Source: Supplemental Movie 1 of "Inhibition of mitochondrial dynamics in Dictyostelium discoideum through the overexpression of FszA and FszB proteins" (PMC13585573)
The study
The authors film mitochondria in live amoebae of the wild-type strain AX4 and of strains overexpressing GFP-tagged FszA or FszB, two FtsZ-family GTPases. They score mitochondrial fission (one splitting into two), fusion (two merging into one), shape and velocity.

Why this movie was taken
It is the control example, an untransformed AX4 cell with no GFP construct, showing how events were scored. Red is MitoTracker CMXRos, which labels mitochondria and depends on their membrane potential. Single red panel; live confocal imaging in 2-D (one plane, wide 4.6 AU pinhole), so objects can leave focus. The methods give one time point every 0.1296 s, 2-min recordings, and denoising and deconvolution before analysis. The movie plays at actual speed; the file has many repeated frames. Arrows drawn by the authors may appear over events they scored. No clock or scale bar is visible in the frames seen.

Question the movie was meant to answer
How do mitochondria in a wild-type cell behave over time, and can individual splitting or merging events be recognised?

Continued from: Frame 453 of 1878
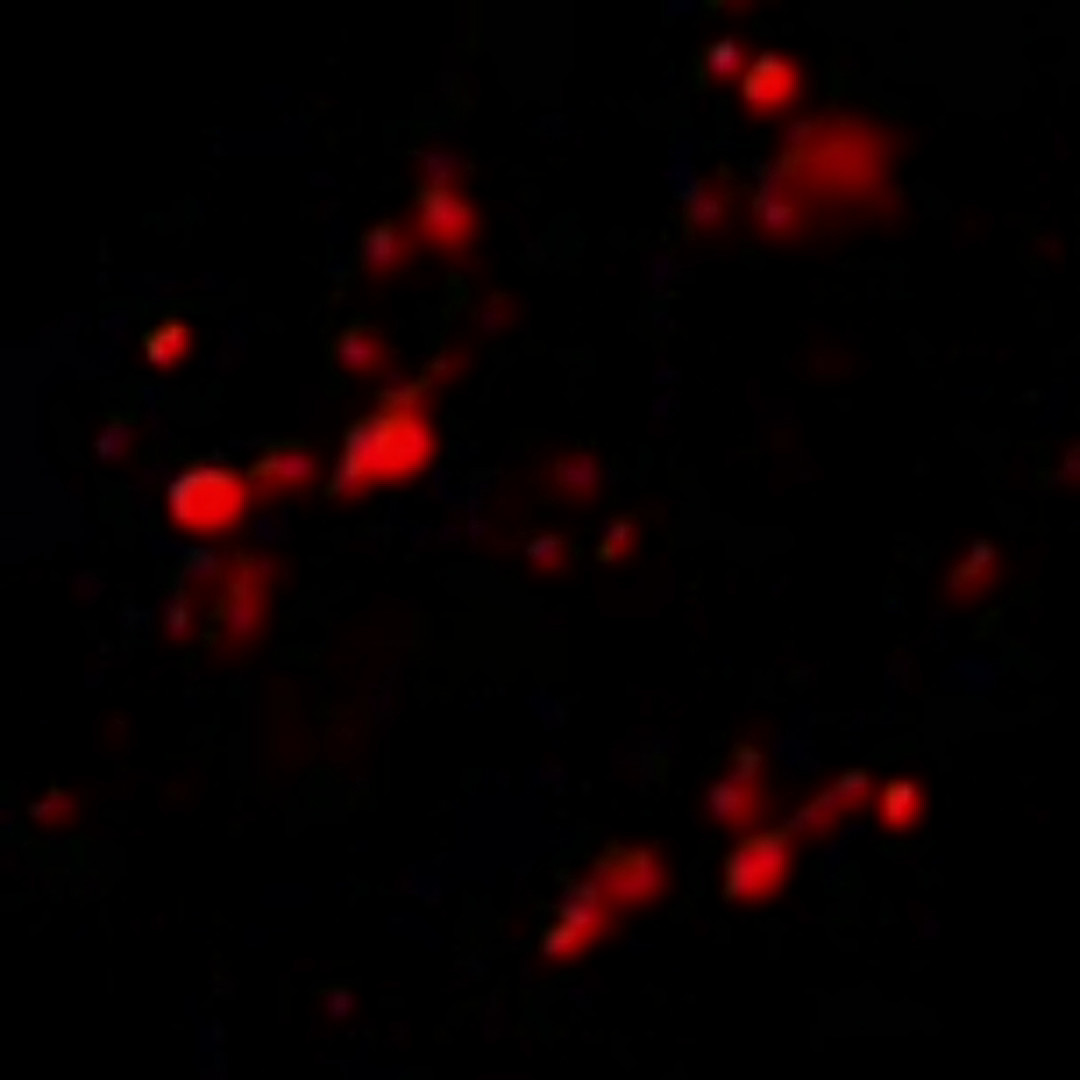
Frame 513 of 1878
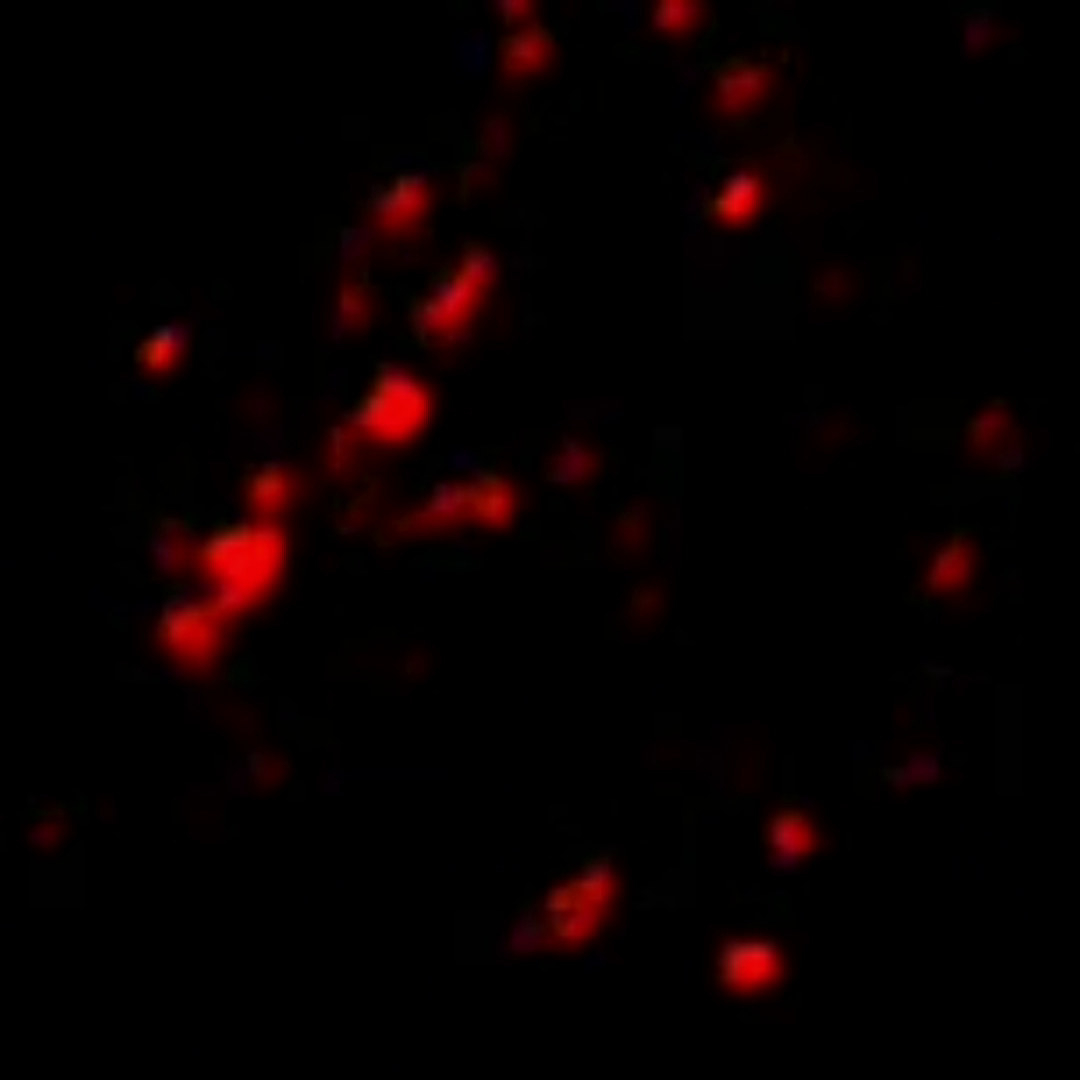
A mitochondrion at the cell's left looks at first like a new fission candidate: the large sphere gains a bud toward the cell's middle, then a smaller sphere and a bright elongated body lie separately. A dim strand already reached the budding point beforehand, however, and the sphere then dims as this neighbour brightens and becomes lobed. A dim mitochondrion rising into focus beside it therefore explains the sequence better than division. Large changes in brightness here need not mean changes in membrane potential.

The large central mitochondrion loses its upper stalk and rounds up, without a traceable daughter. A rod above it sharpens from a separate dim streak, so recoil or defocus is likelier than scission.

At lower right, the gap widens between the large body and the strand attached to its small sphere, but the strand and sphere then fade, leaving fission unproven. Near the top, a mitochondrion travels steadily outward, probably carried by motors along a microtubule. The hazy mass has almost vanished, probably defocusing rather than dispersing.

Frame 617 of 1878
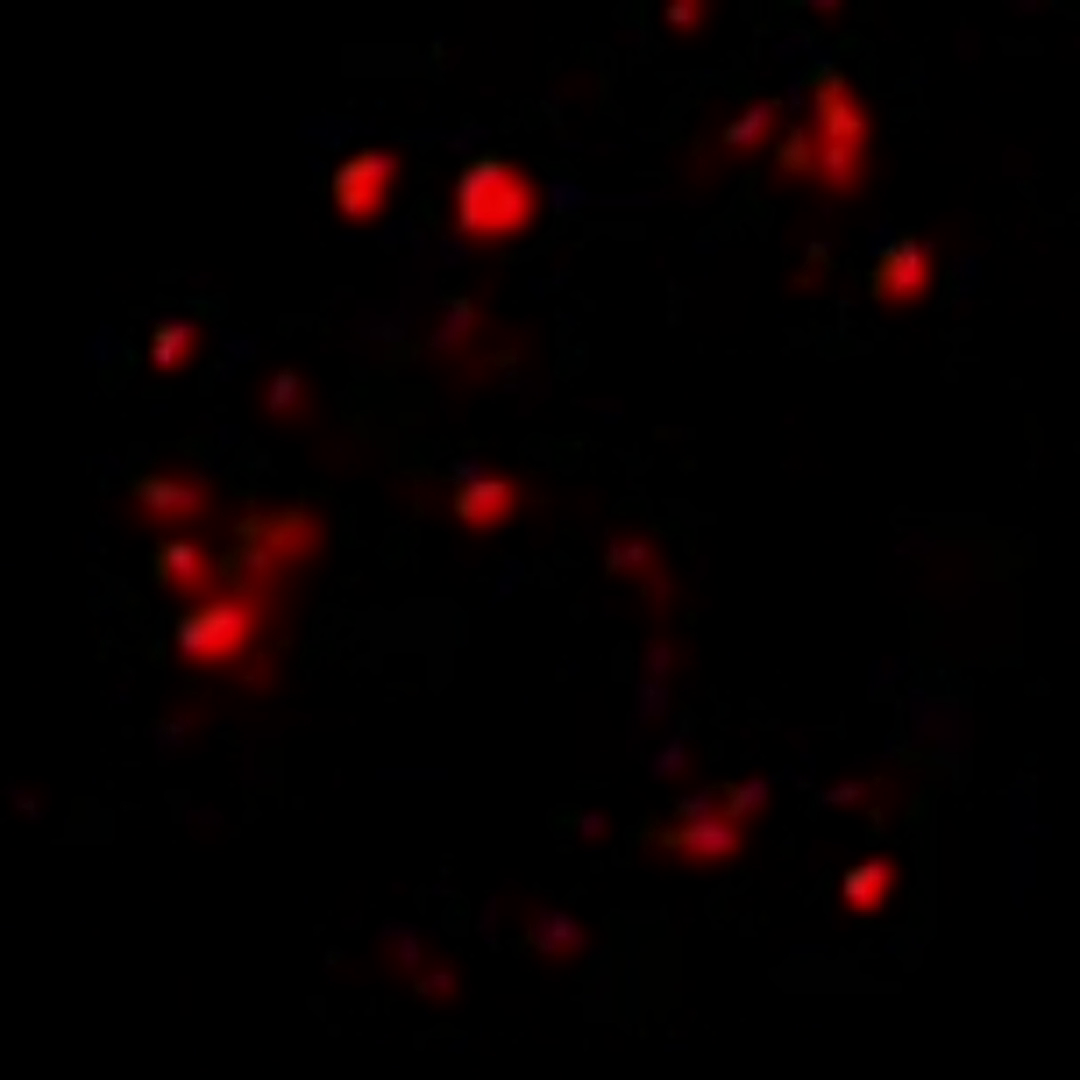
The mitochondria keep making and breaking contacts, and the upper left shows how hard such events are to score. An oval there becomes a long lobed body, probably by lying against neighbours, then resolves into an oval and a small sphere that separate. Because the lobed body was not clearly continuous beforehand, release from contact is as likely as fission. A larger mitochondrion sharpens on the other side of the small sphere, draws out a thin tail into a faint strand, and rounds up. The small sphere between them vanishes, but it dims to about a third of its signal while still lying apart from the oval, so it probably left focus rather than fused.

The large central mitochondrion draws out tails at both ends, becomes a blurred rod and fades without a traceable daughter, so stretching and defocus explain it better than division. The bright left group opens into several bodies, weakening the earlier bud-based fission candidate there. At lower right, three small mitochondria briefly line up, and a faint beaded strand then appears nearer the middle; both arrangements could follow microtubules, which are unlabelled.

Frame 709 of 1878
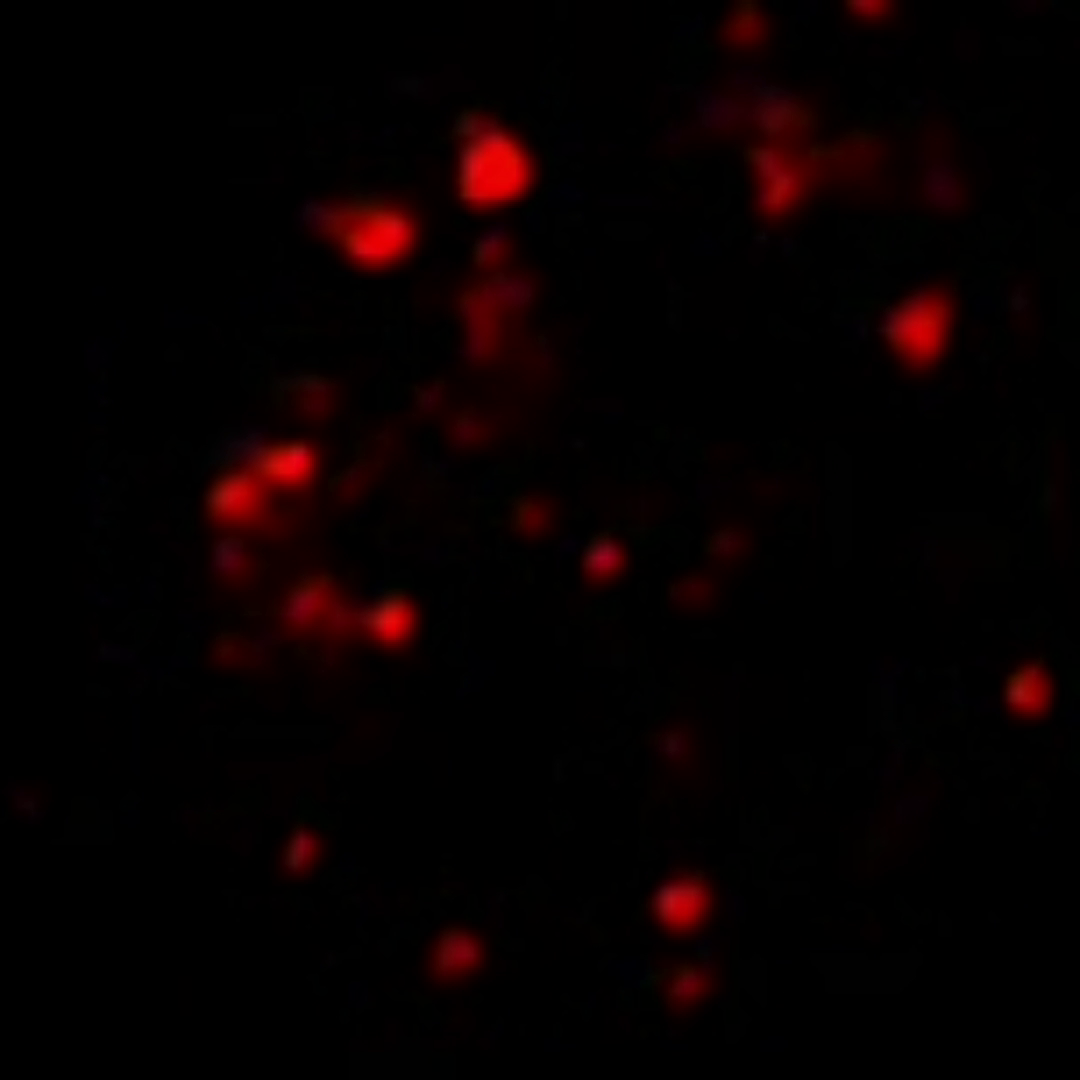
Repeated contact and rearrangement continue without a secure division. At upper left, the oval mitochondrion beside the large sphere bends into a lobed V, extends toward that sphere, appears as several dim lobes, then becomes one bright oval with a faint tail. That reversibility fits a folding, deforming mitochondrion or a stack of touching ones, and neither needs division or fusion.

A fusion candidate lies at the cell's right: a sphere gains a small dim neighbour, then becomes a single, longer body that rounds into a wedge while the neighbour disappears. The neighbour may instead have slipped behind it, and the sphere had already enlarged beforehand.

The small left sphere stays nearly still, then moves inward and meets another mitochondrion, stop-and-go behaviour suggesting motor transport. Only their contact is visible so far. The mid-cell beaded strand fades to scattered spots, so it was probably aligned mitochondria, although breakage or defocus remains possible. A stationary sphere at the right edge brightens, probably entering focus.

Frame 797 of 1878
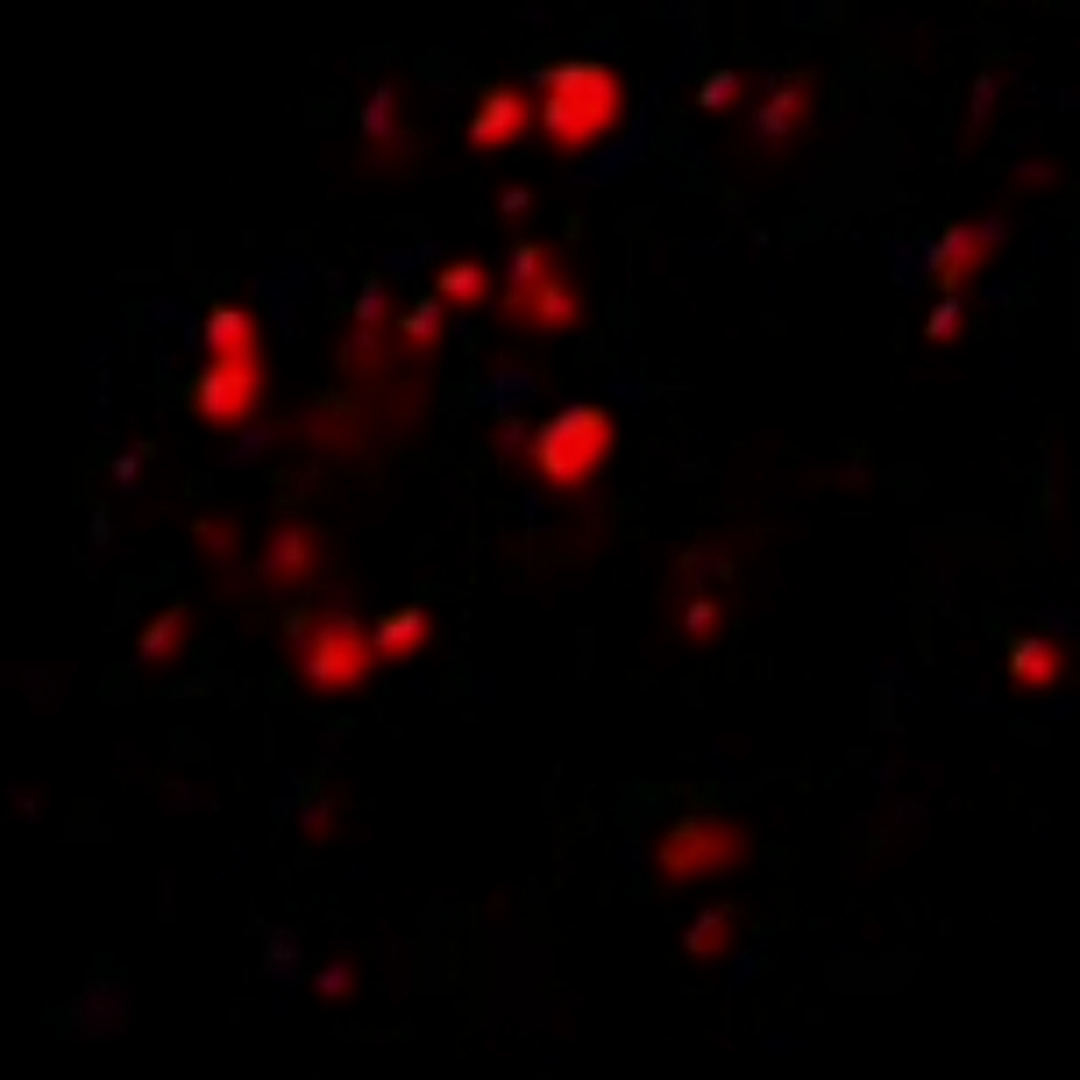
A mitochondrion just below the large upper sphere now gives a fission candidate that the authors themselves mark with an arrow. It starts as one rounded body, lengthens, blurs, then resolves into two small spheres. This sequence fits constriction and scission, but the daughters stay close and end as a touching, angular pair. Full separation, and so completed division, is not secure; two stacked mitochondria shifting in depth could look similar.

Lower in the cell, another mitochondrion lengthens with a dim bump, then two bodies lie clearly apart and remain so. Fission is possible, although the bump may have been a neighbour rising into focus.

The wedge at the cell's right breaks up into a dim chain, then a rod and a small sphere that stay apart. This weakens the earlier fusion claim: it was probably stacked mitochondria, or a merger soon undone. The mid-cell oval brightens from a faint body without visible merging, so it probably entered focus.

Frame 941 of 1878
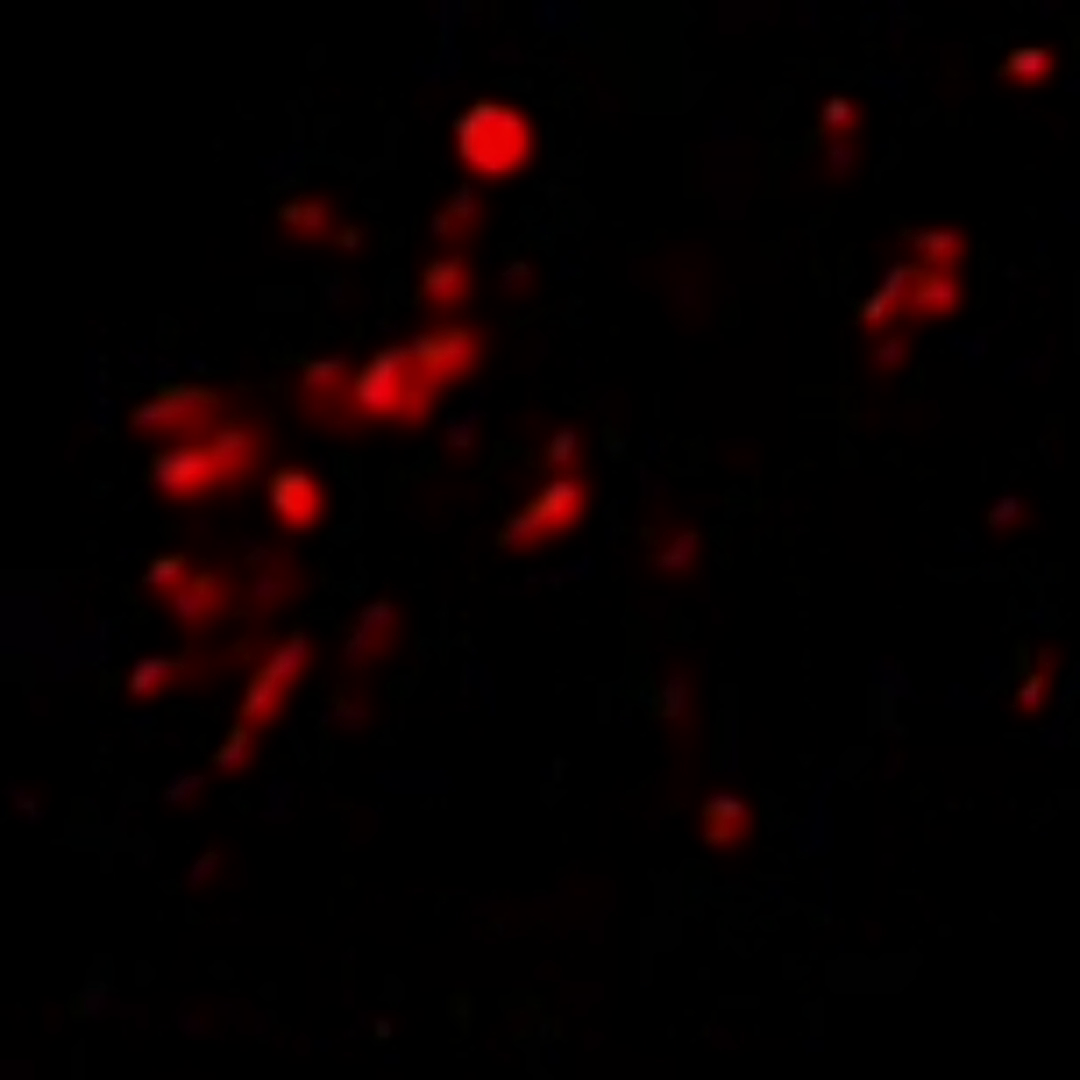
The mitochondria between the large upper sphere and the cell's left shift from scattered bodies into a line. They briefly look like one curved strand, then resolve into beads and a bright lobed cluster. Alignment along a shared microtubule is likelier than a quick fusion and re-division. The pair beneath the upper sphere, marked by the authors, stayed in contact before joining this line, so completed fission there is still not shown.

At the left, a two-lobed mitochondrion compacts into one oval, opens into two bodies that stay distinct for about a second, then closes up again and dims. Such reversal fits stacked or touching mitochondria better than division. A bright rod soon appears at the same place and releases a sphere that keeps clear of it to the end of the interval, a fair fission candidate, although a neighbour may have risen into focus behind it.

At lower right, a sphere tethered to a smaller one by a thin strand becomes one oval. That fits fusion or recoil of a continuous mitochondrion, but it soon looks two-lobed again, then small and dim, so neither is secure. The large upper sphere leaves view at the top; a similar one later returns, probably the same mitochondrion.

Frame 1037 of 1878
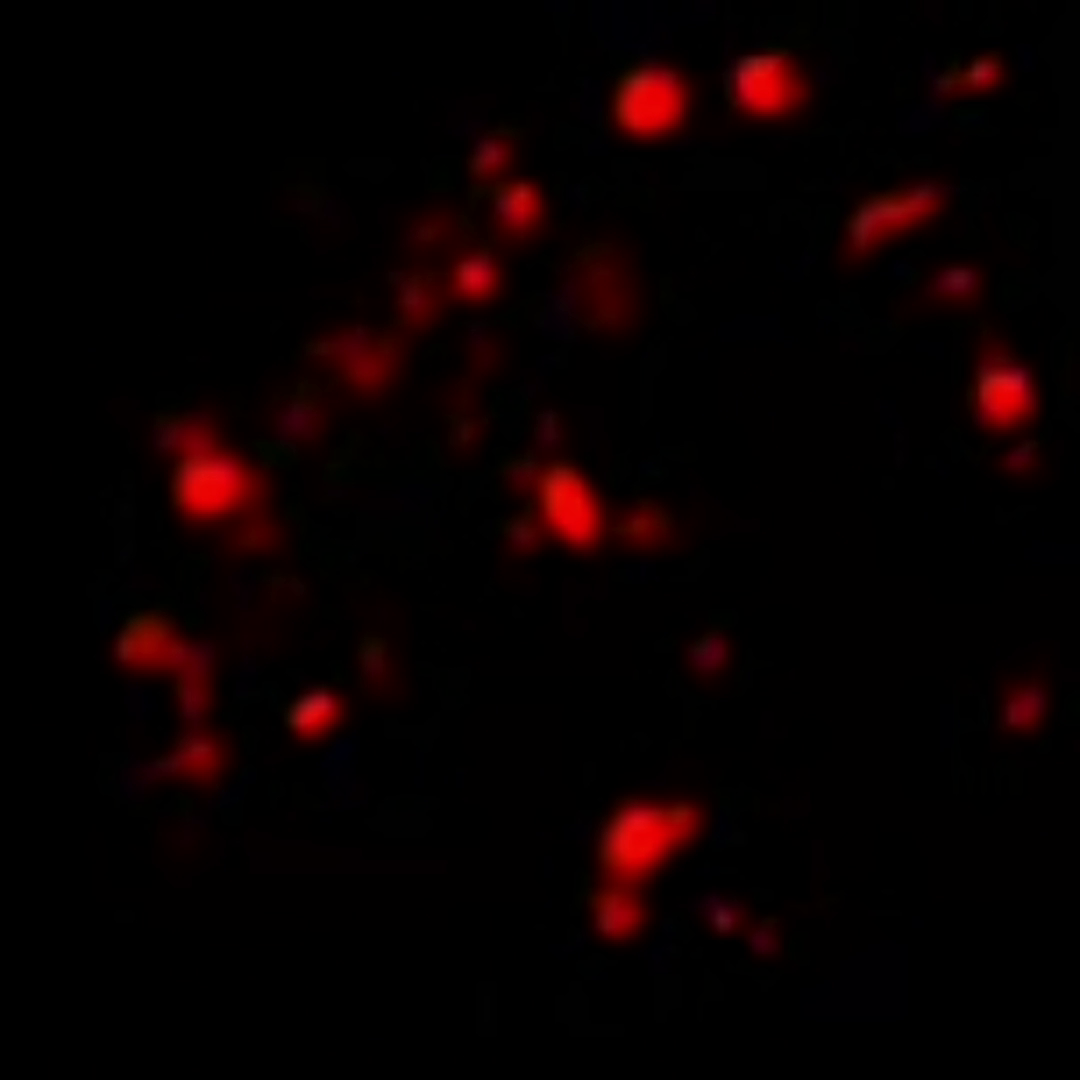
The authors' arrow now marks a probable fusion at the cell's upper right. A beaded chain there first loosens, leaving its lower part as a separate body; the two upper mitochondria, linked in a hook, then become one compact triangular body. It reopens briefly into a two-lobed V before straightening into a continuous rod. Membrane merger followed by remodelling would explain this, but so would one mitochondrion folding and unfolding, or two lying end to end, so fusion is not secure.

Near mid-cell, a tapered rod resolves into an oval and a small sphere that remain apart, a fair fission candidate, although the sphere dims and stays close. Lower down, a sphere becomes a linked pair, but one partner grows too large and bright for simple division, so another mitochondrion probably entered focus.

The bright lobed cluster at upper left disperses into dim strands and then a line of separate bodies, supporting reversible alignment, possibly along microtubules, rather than lasting fusion.

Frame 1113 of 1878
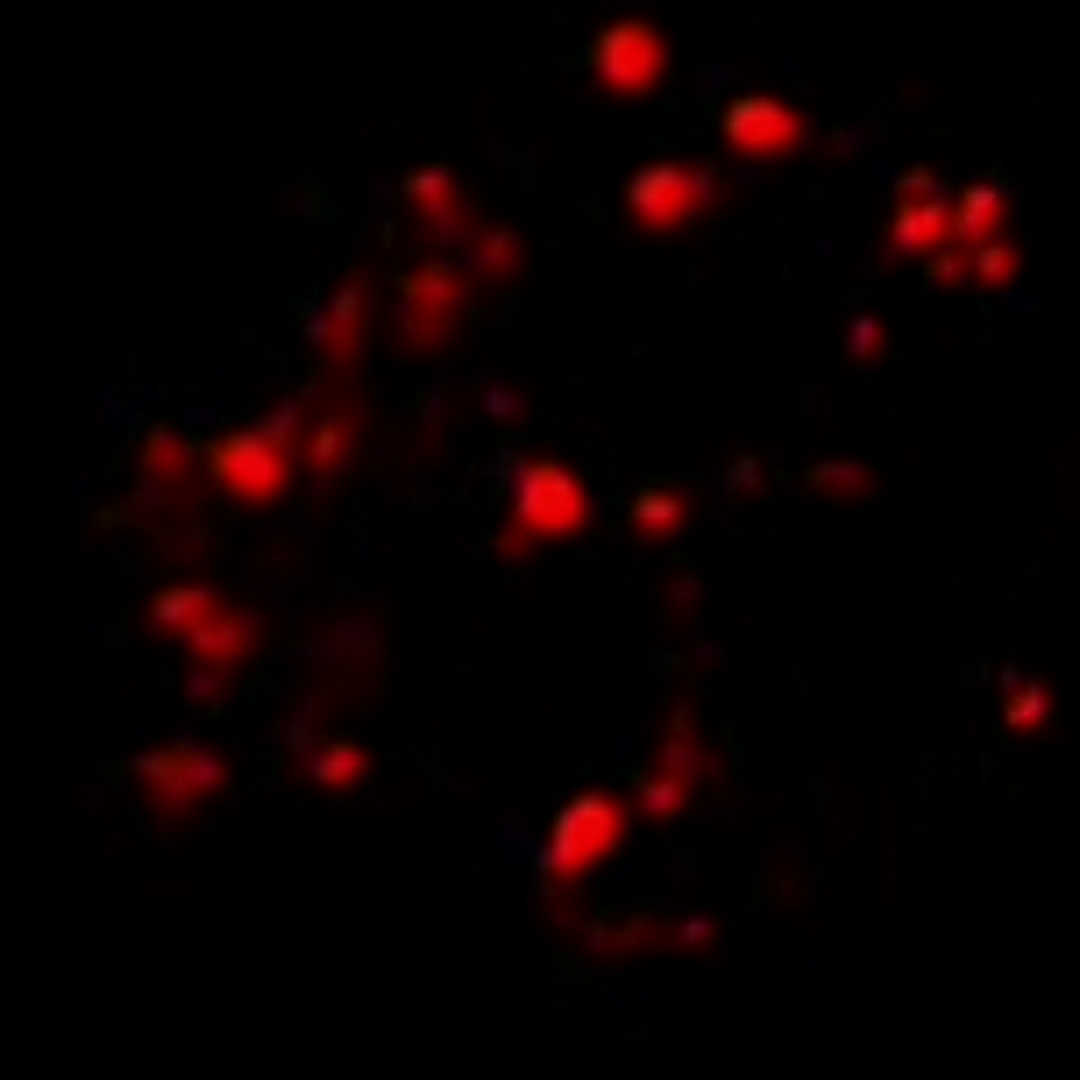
The strongest division candidate of this interval is at the cell's right edge. A rounded mitochondrion lengthens, narrows at a waist, and resolves into two bodies that move well apart, one toward the upper-right group, the other inward and dimming. Just after separation the two together carry about as much MitoTracker signal as the stretched parent, which fits scission of one organelle followed by transport. Small bodies lay against it just before it rounded up, however, so a cluster that overlapped and then parted is not excluded.

The authors' arrow marks a division they scored inward of the bright left body. A faint, curved streak brightens and opens into two small bodies with a clear gap, which stay apart for about half a second before blurring among neighbours. The parent is dim, so its continuity is less certain than the separation.

In the lower cell, two touching spheres become one tapered body, then an oval trailing a thin, curved, beaded strand. They may have fused, or one may have been drawn out, probably along a microtubule.

The upper-right rod gives way to a cluster of small bodies, weakening the marked fusion as a lasting merger, though arriving neighbours contribute. The hazy oval beneath the upper spheres sharpens as it enters focus.

